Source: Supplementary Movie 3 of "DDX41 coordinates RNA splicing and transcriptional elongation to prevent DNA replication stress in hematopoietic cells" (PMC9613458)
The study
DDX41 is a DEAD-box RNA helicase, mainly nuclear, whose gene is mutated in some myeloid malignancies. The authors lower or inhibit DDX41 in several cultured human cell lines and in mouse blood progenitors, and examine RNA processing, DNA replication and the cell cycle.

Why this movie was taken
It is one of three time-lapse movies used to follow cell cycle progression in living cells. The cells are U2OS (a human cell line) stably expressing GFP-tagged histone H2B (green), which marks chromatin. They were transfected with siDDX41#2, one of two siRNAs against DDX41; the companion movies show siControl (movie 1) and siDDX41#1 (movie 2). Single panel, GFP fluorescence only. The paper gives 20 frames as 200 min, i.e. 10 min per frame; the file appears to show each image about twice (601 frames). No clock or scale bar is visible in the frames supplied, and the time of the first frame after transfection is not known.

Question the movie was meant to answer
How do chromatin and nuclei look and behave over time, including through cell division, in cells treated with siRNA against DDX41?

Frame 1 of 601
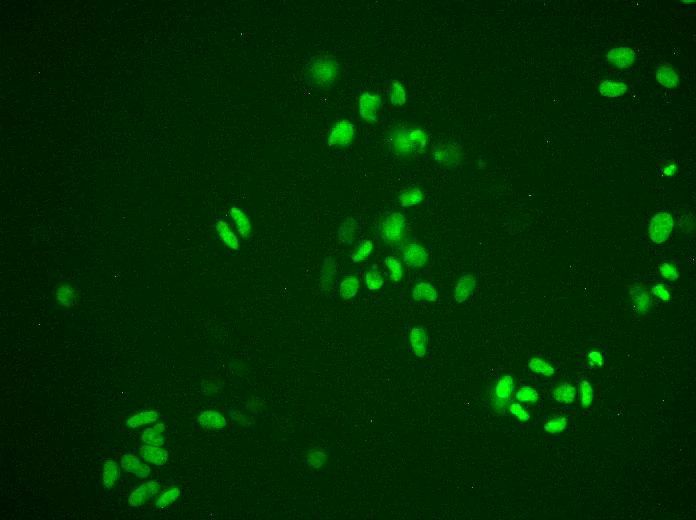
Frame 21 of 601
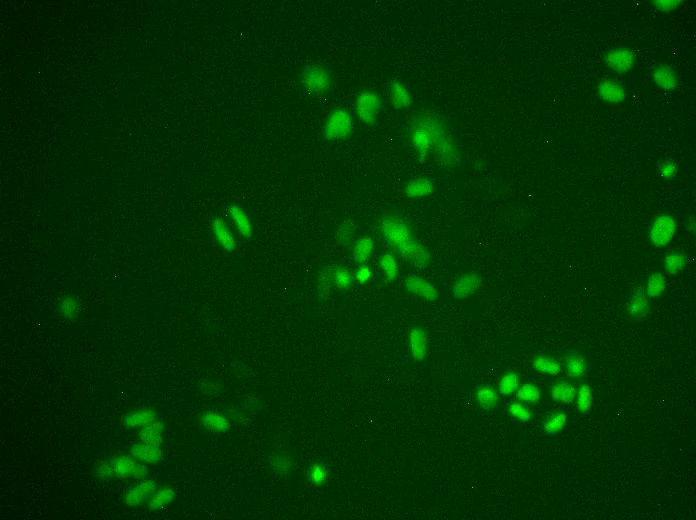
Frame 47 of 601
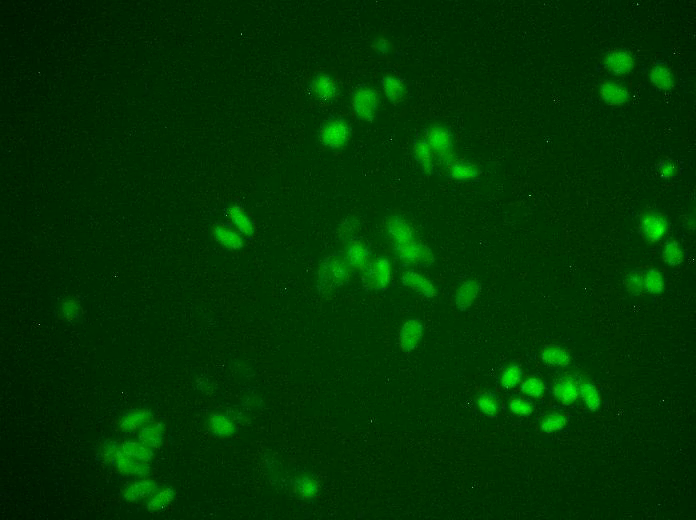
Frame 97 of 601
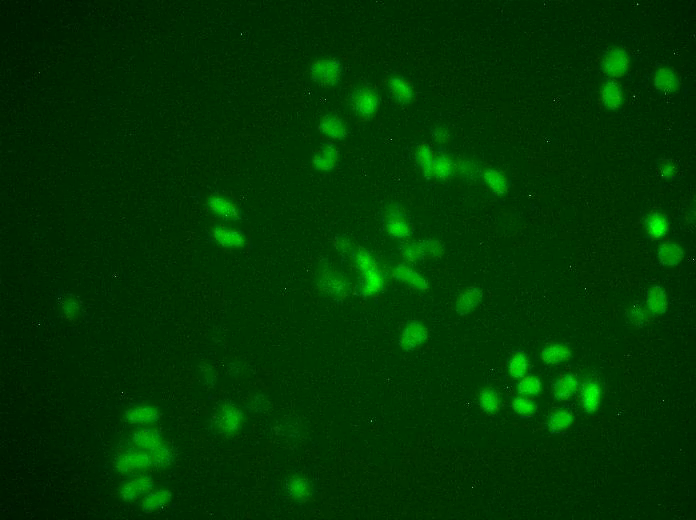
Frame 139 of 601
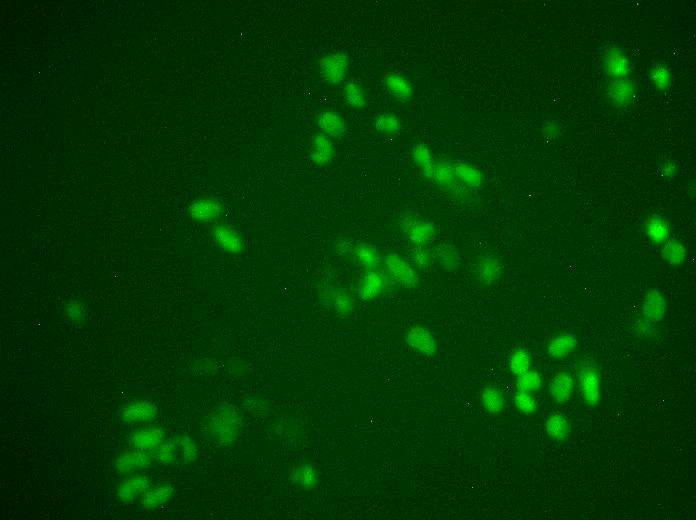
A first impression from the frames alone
Two nuclei travel as a unit for about 36 h, then condense and realign in the same 10 min step: possibly one binucleate cell or tightly coupled sisters. Frames: the two nuclei stay within about two nuclear lengths of each other, turn together and never divide. Between frames 431 and 446 both become compact, facing bodies, within one 10 min step by the notes. They then keep almost constant spacing to the end (more than 13 h), although one was crescent-shaped and the other oval before the collapse. Knowledge: nuclei sharing one cytoplasm respond together to mitotic or death signals, and sister cells often share the timing of fate. Inference: the notes treated this as two cells, but a single binucleate cell left by an earlier failed cytokinesis would explain the same-step switch more directly. Inherited protein levels or damage in two sisters, or one detaching cell pulling the other, remain possible. The rather wide spacing argues somewhat against one cell.

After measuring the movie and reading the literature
Two neighbouring nuclei jerk together within ten minutes
In one pair of nuclei that had been neighbours for about 36 hours, both sprang to a new place and tightened within one 10-minute step and later changed shape at different times; two attached, perhaps sister, cells coming loose would explain it, but one cell with two nuclei cannot be ruled out.

The deciding test, a membrane or phase image showing one cell or two, cannot be run on these H2B-only movies. What follows rests on one clear pair of nuclei in one movie.

At frame 1 the two are equal, parallel plates, the look of recently divided sisters, although their birth is not filmed. I see no division of either for 36 h.

The claim that they travel as a unit does not hold. One stays near its starting place while the other swings round it, spacing rising from 19 to about 60 px. Hourly displacements are essentially uncorrelated (r=0.13); 49% of 43 neighbour pairs here and 44% of 111 in control score as high or higher.

The sudden event does hold. Between frames 433 and 435 the nuclei jump 21 and 56 px, come closer and realign, while the measured remainder of the field stays still. It is the strongest local brightness gain in the movie. Half-maximum area falls by about a quarter in both, but thresholded area hardly changes and one nucleus had begun shrinking earlier, so rounding or focus may explain much of the "condensation". A mechanical link at that moment is likely; whether as one cell or two attached cells is not seen.

Later shape changes start at different times. The upper nucleus dims at about 90 min, with its light becoming less concentrated; the lower turns circular at about 200 min. These are different in kind, and at frame 479 the two shift slightly together again, which speaks against full independence. Both then lie almost still to the end.

My best guess is loss of adhesion and contractile recoil in two attached, perhaps sister, cells (60%); a binucleate cell remains a serious rival (30%). Death is inferred from compaction and lost motility, not shown. The nearest work I opened describes interphase rounding over about 15 min in single detaching cells (PMC10165398); sister death times are known to correlate (PMC6303304). New here is only the single joint example.

In one control case a collapsing nucleus left its neighbour unaffected; a smaller joint shift of an overlapping pair occurs later in this movie. Most candidates in the other movies were not inspected, so no dependence on DDX41 is claimed. The paper does not describe the pair, and Fig. S3A shows another region.

Decisive experiment: membrane marker with H2B, tether and caspase reporters, over many sister and non-sister neighbours in control and knockdown. One membrane around both nuclei would overturn my reading.

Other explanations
1. One binucleate cell after failed cytokinesis (about 30%). For: same-step jump and compaction, shared small shift at frame 479, stable later spacing. Against: uncorrelated motion over 1-2 h, although nuclei in one cytoplasm may move relative to each other; spacing up to about two nuclear lengths; later changes at different times. Not excluded: no outline visible at high gain.
2. Sisters joined by a persistent intercellular or chromatin bridge that recoils (about 10%, counted within the best explanation). For: joint jump, spacing shortens. Against: no H2B-positive strand between the separated nuclei, though an ultrafine or cytoplasmic link would not show.
3. Inherited damage timing both fates without mechanical coupling (about 5%). Could explain death within hours, not easily a shared large jump in one step.
4. Splice, stage shift, drift or chance (about 2%). Field is stationary; the chance rate of two independent jumps was not computed.
5. Mitosis: no metaphase or division seen, both bodies persist 14 h. Rejected.

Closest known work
Nearest: PMC10165398 (opened, passages): interphase HeLa cells round over about 15 min when adhesion is partly lost, by actomyosin contraction. Same: rapid interphase rounding. Differs: Accutase-induced, single cells.
PMC6303304 (opened, passages): sister time-to-death after vincristine correlates (r=0.54; unrelated 0.05). Same: linked sister fates. Differs: drug, non-adherent leukaemia cells, many pairs, no joint jump.
PMC12528419 (opened, passages): daughter nuclei joined by chromatin bridges are under tension. Differs: visible bridges, no detachment.
PMC12217976 (not opened): BLM-deficient cells with bridges abandon cytokinesis. PMC12528690 (not opened): apoptotic retraction leaves a footprint.
What is left as new: only one example of a joint jump of two nuclei followed by separately timed shape changes.

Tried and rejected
Field shift or splice: field still at the step. Travelling as a unit: correlation ordinary for neighbours. High-gain search for a common cell outline: none visible, so undecided. Paired-jump search across movies: many candidates are sidelobes of one event or single cells, so counts are not used as a rate. Mitotic reading: no metaphase or division. Thresholded area as a condensation measure: insensitive to blur, shown beside half-maximum area.

